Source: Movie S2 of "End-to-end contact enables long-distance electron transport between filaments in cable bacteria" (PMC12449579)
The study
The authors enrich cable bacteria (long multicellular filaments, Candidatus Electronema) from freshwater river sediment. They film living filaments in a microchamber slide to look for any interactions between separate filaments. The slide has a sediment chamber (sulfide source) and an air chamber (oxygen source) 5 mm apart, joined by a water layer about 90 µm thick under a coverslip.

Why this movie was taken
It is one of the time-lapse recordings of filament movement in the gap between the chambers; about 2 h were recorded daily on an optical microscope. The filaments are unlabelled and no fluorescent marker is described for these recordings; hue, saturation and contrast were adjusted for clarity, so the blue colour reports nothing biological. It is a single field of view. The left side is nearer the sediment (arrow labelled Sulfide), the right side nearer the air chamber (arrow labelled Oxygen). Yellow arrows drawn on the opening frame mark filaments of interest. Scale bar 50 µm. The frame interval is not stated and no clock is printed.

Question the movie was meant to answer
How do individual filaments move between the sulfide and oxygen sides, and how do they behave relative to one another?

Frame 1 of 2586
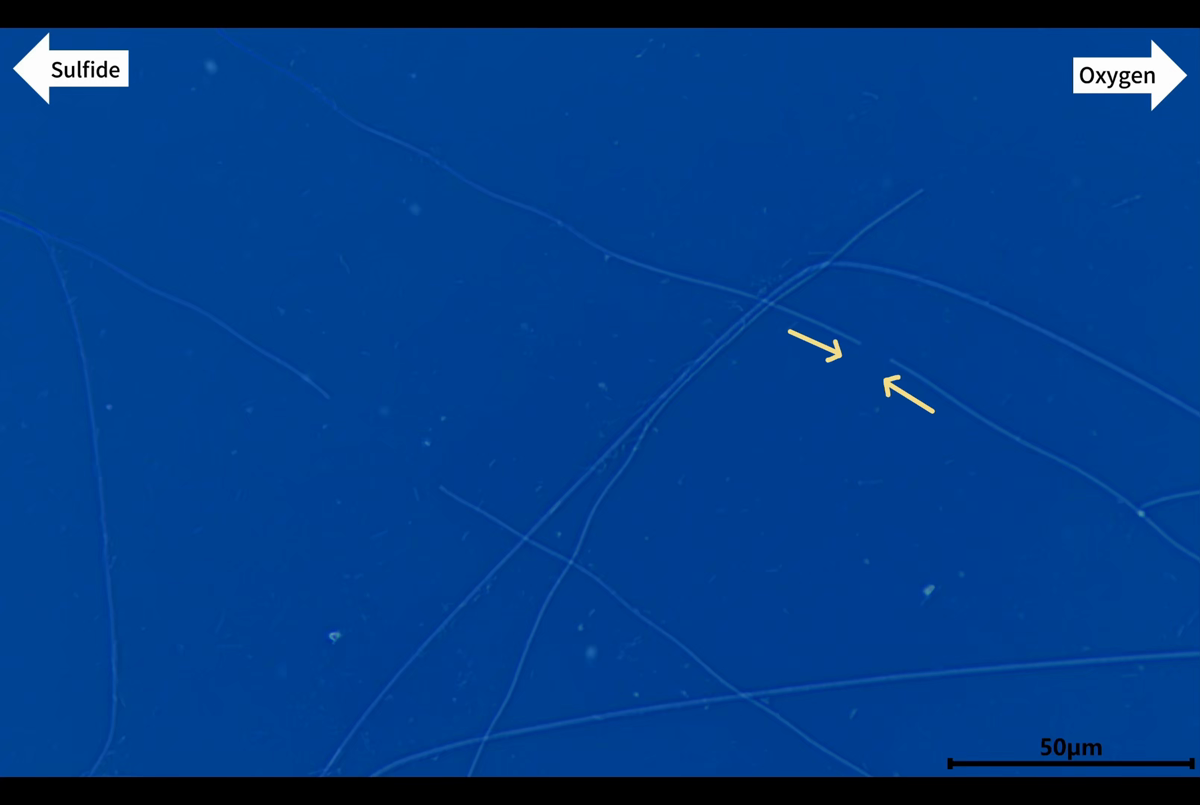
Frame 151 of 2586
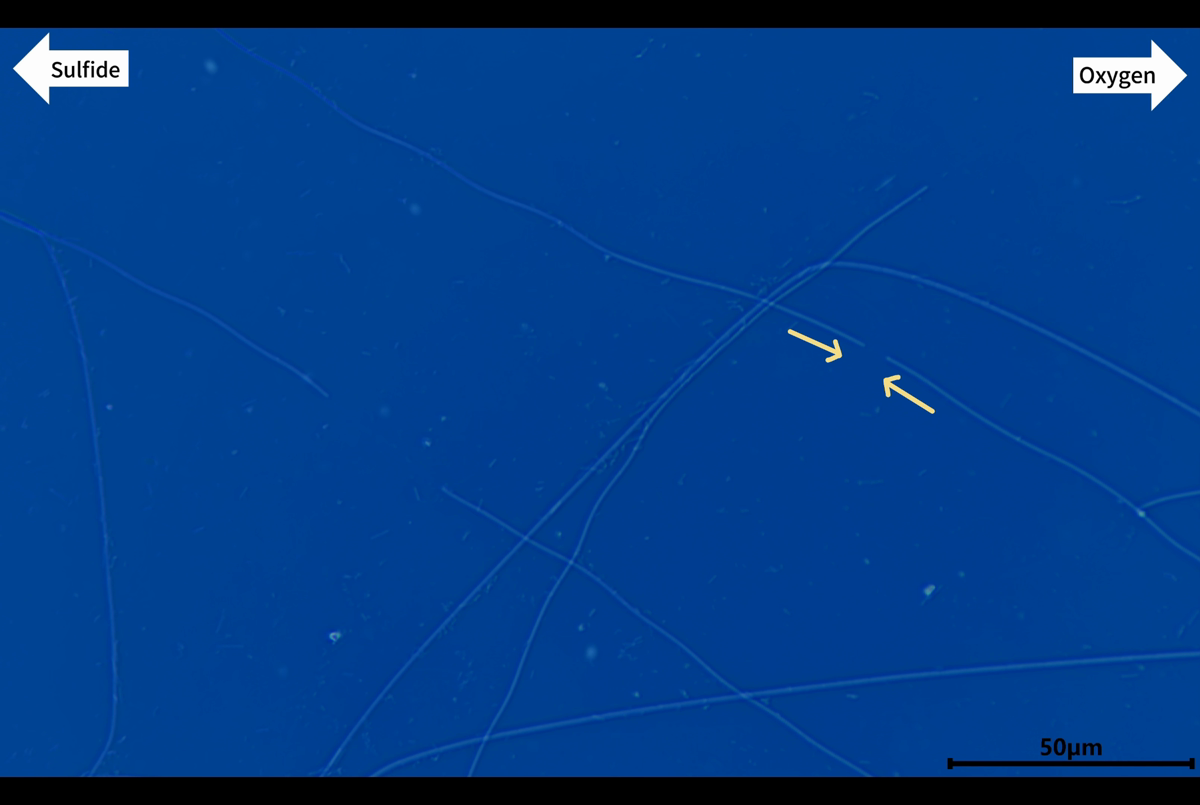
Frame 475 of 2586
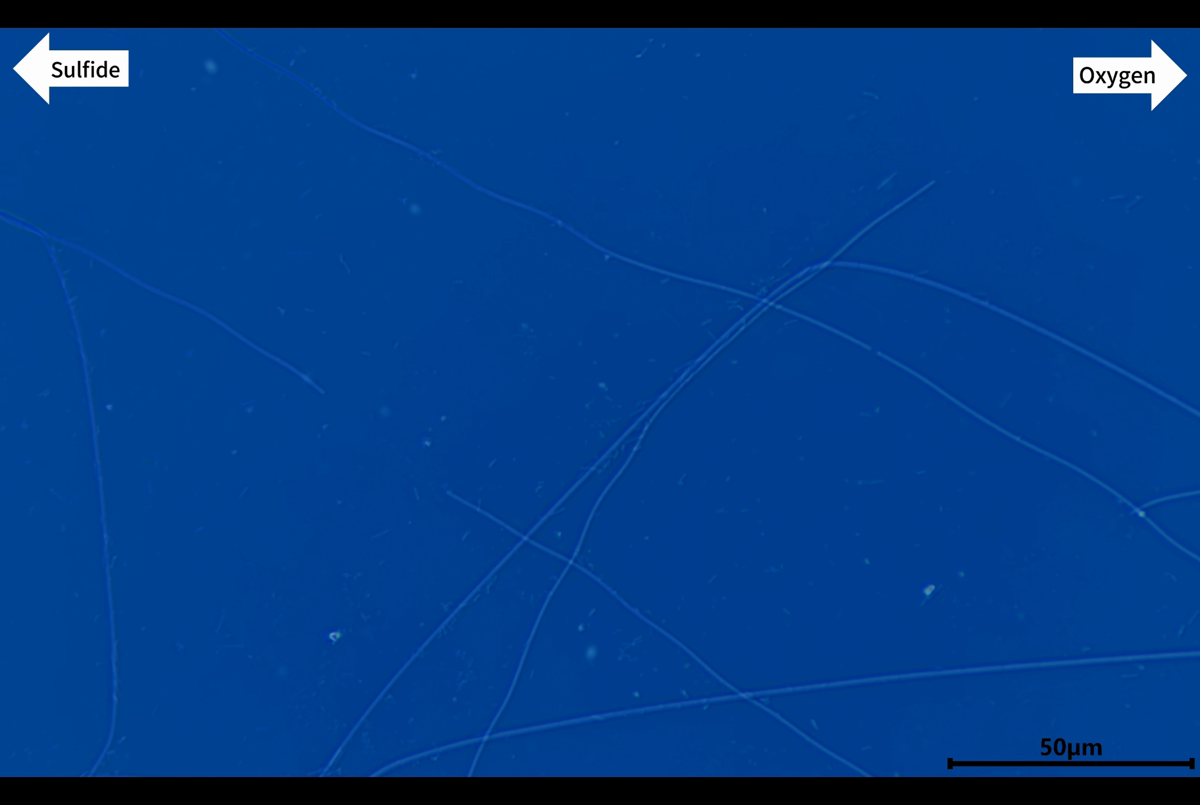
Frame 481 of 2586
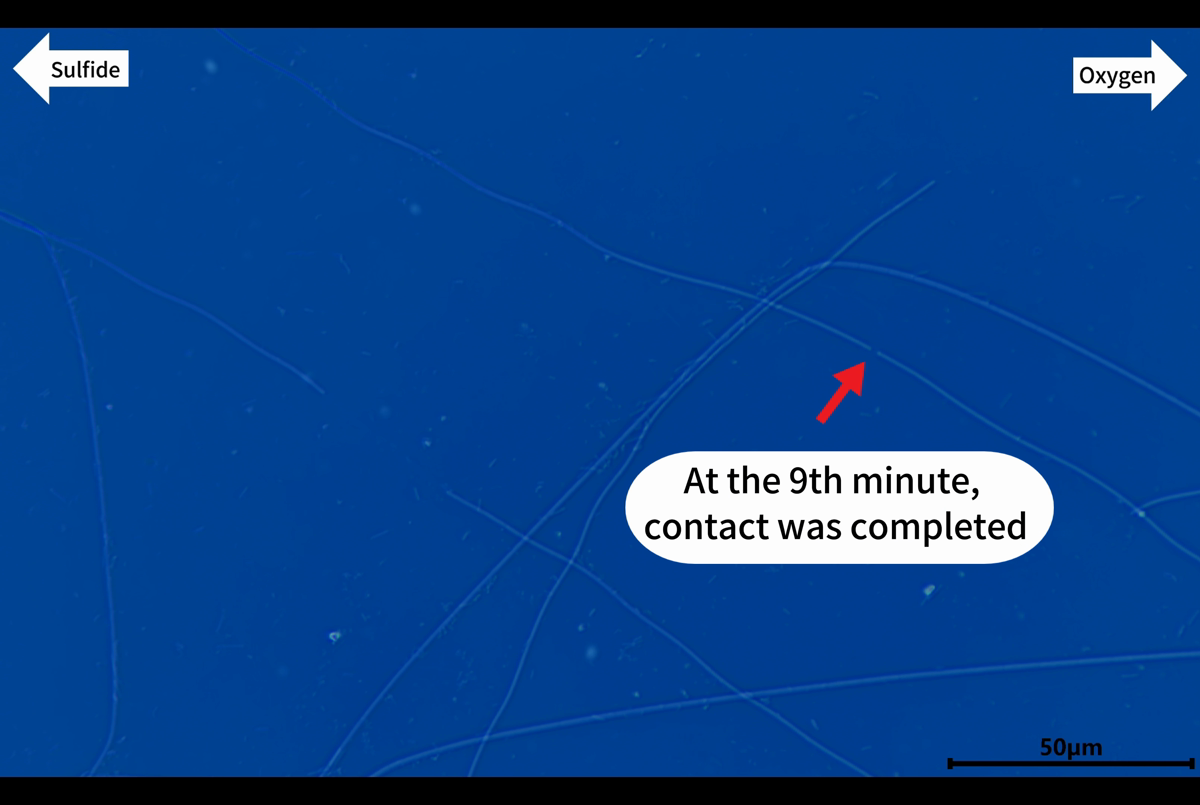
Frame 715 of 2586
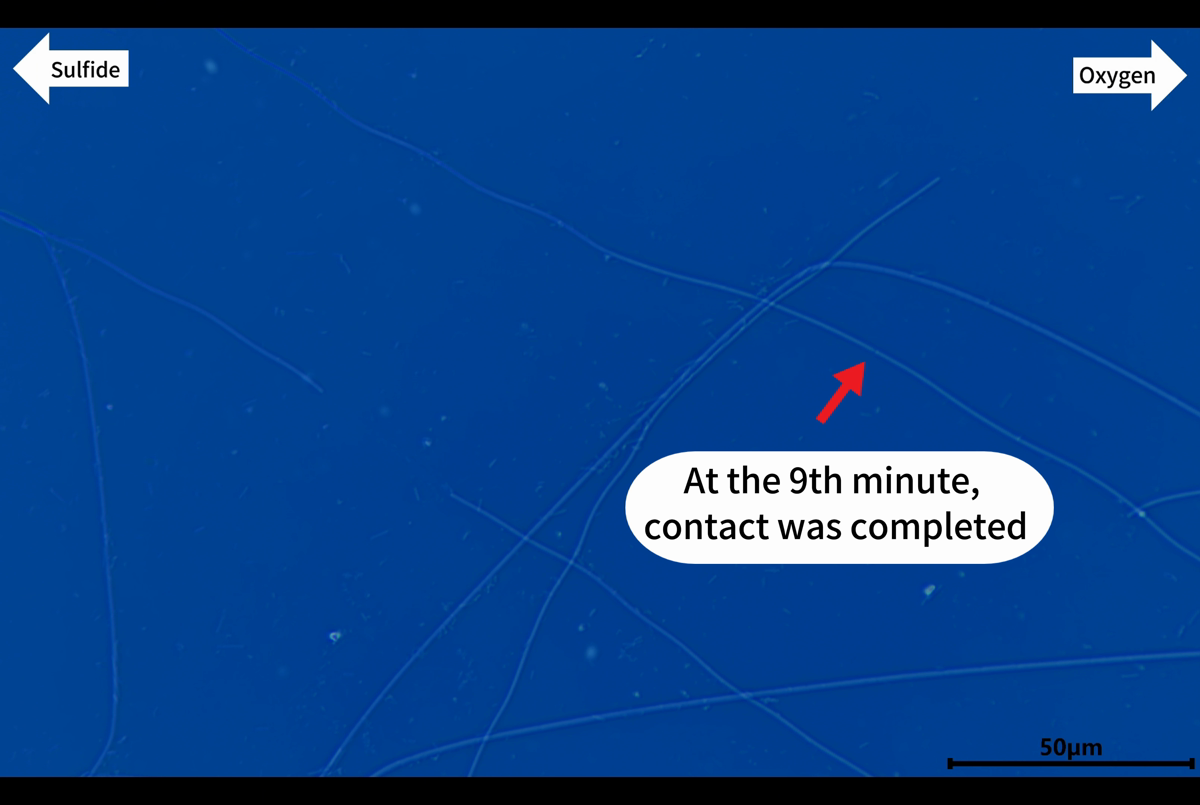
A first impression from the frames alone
Each free end reverses exactly once, which is more regular than random switching. Seen in frames: the six followed ends each reverse once (near frames 850, 860, 1020, 1350, 1800 and 2290), none twice and none never. Every direction held at the start has become its opposite by the end. From probability alone, six independent random events placed among six equal filaments would fall one per filament only about 1.5% of the time. Inference: reversals may have a refractory period or a slow internal clock with run lengths comparable to the roughly 34 min movie, so filaments would shuttle back and forth. If so, reversal of the touching pair may be scheduled rather than caused by contact. The sample is small, and some ends could belong to one filament outside the field.

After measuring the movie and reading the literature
Every filament tip reversed once, probably by chance
All six followed tips of electricity-conducting bacterial filaments in this movie turn back exactly once, but neither of the two sister movies that could be measured repeats this (counts there run from zero to about seven), so the tidy 'once each' is most likely a small-sample coincidence; just one filament elsewhere turned back at notably even intervals.

Cable bacteria glide along their own axis, so a filament's tip shows when it changes direction. The first reader saw that all six free tips in Movie S2 turn back once, and suggested a slow internal clock.

The observation is right: 6 of 6 followed tips show one turning point and no second. A turns on a plateau at frames 640-850, B near 1750-1800, C near 2240-2290, D near 830-900, E near 1320-1350 and F near 1000. Fixed particles stay put, so this is not drift. The 1.5% chance figure is correct but was chosen after seeing the pattern, and becomes 3.8% or 9.4% if only five or four tips are independent.

The rule fails in 2 of 2 other movies that could be measured. In the first 600 frames of S3, about 25 minutes by its captions, four of five unobstructed tips never reverse and one reverses once. In the next 420 frames, seven filaments reverse two to about seven times. In S4 tips reverse about zero to two times. Counts are no more even than chance (P = 0.49 in the seven-filament set; the other two sets have too few events to say much). S3 is edited: cleanly tracked tips change speed 3-6-fold at its joins, so runs were compared only within one segment. The decisive test, many filaments in uncut 2 h recordings, cannot be run here.

One measurement goes against pure chance. CB-1 in S3, 1 of 7 filaments, has six completed runs of about 32-51 frames (P about 0.0004, about 0.002 after correcting for five filaments). Two turns are extrapolated, but its visible minima are 78, 90 and 88 frames apart. Pooled within-filament evenness gives P = 0.02, but 0.10 without CB-1. A shared slow clock is contradicted; a refractory period in individual filaments is possible and its mechanism untested.

On contact: 4 of 4 tips without end-to-end contact also reverse, and the touching pair does not turn together. A turns during contact, and B about 400 frames after the gap starts reopening. Contact is not needed for reversal; whether it influences reversal is untested, with one pair.

The paper reports back-and-forth movement but, in what I read, no reversal statistics. Figs 4 and 6 were opened; no supplements were provided. Instant direction changes in cable bacteria are in print, and refractory reversal is modelled for a cyanobacterium. The key motility paper could not be opened. Verdict: real, ordinary behaviour, with 'once each' most likely coincidence.

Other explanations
1) A refractory period or noisy clock specific to a filament (about 15%). For: CB-1 and pooled P = 0.02. Against: 1 of 7 filaments carries it; P = 0.10 without it; completed runs differ several-fold between filaments. Mechanism untested.
2) A slow clock common to all ends with a period near the movie length (under 5%). Against: counts of 0 to about 7 in S3.
3) Slime-track boundaries set run length (about 25% as a contributor, not exclusive). For: tips retrace the same path; tracks set reversal frequency in a gliding cyanobacterium. Against: CB-1's turning points move by tens of µm, minima from about 130 to 100, 84 and 25 µm and later maxima from over 140 to about 120 µm. Trails are not visible here, so untested directly.
4) Contact triggers the pair's reversal. For: A plateaus and turns during contact. Against: 4 of 4 ends without end-to-end contact reverse too, and B turns only after separation. One pair only, so not excluded.
5) Drift, focus or editing artefact (under 2% for S2). Fixed particles stay fixed; ends turn at different times. S3 is edited: the four cleanly tracked ends (G, I, K, CB-2 left) change slope 3-6-fold at frame 600, three of them (G, K, CB-2 left) again at 1020, and J jumps at 1020. The CB-1 turn at 1021 was therefore left out of its runs.

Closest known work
Nearest opened: PMC7071850 (keyword passages) says cable bacteria glide and 'can instantaneously change their direction of motion'. Same organism group and behaviour; no run lengths in the passages read. PMC12449579 (source): same filaments and back-and-forth motion; no reversal statistics.
PMC12286601 (opened, keyword passages): gliding filamentous cyanobacterium, over 1700 reversals, tracks setting reversal frequency and a model with a refractory memory. Same idea, different organism.
PMC10036481 (opened, keyword passages): cable bacteria on slides; no reversal timing in the passages read.
PMC11337825 (not opened; abstract only): cable bacteria retract from an electrode when the potential is switched off.
PMC4907201, Motility of electric cable bacteria: not in the open collection and the most likely place for reversal measurements, so novelty is not secure.
Left as possibly new: only the even run lengths of one filament (CB-1 in S3).

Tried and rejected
First all-frame array ran out of memory; redone with path-only sampling. The tracker failed on C; replaced by a threshold track. Automatic tracking failed on J in S3, and on H and CB-2 left where other filaments or debris cross, so J, CB-1, CB-2 and CB-3 turns were read by eye from enlarged kymographs. H also reverses after frame 600 but is obstructed and left out of the counts; CB-1 before about frame 720 is hidden. Held-frame analysis did not give a clean frame interval. S3 minutes could not be calibrated, since captions imply a steady clock while slopes jump 3-6-fold at the edits; run statistics use frames 600-1020 only. Exponential tests there ignore that short windows favour short completed runs. S4 counts are by eye. Not run: S1 tracking, and formal error bars on CB-1's turning frames.

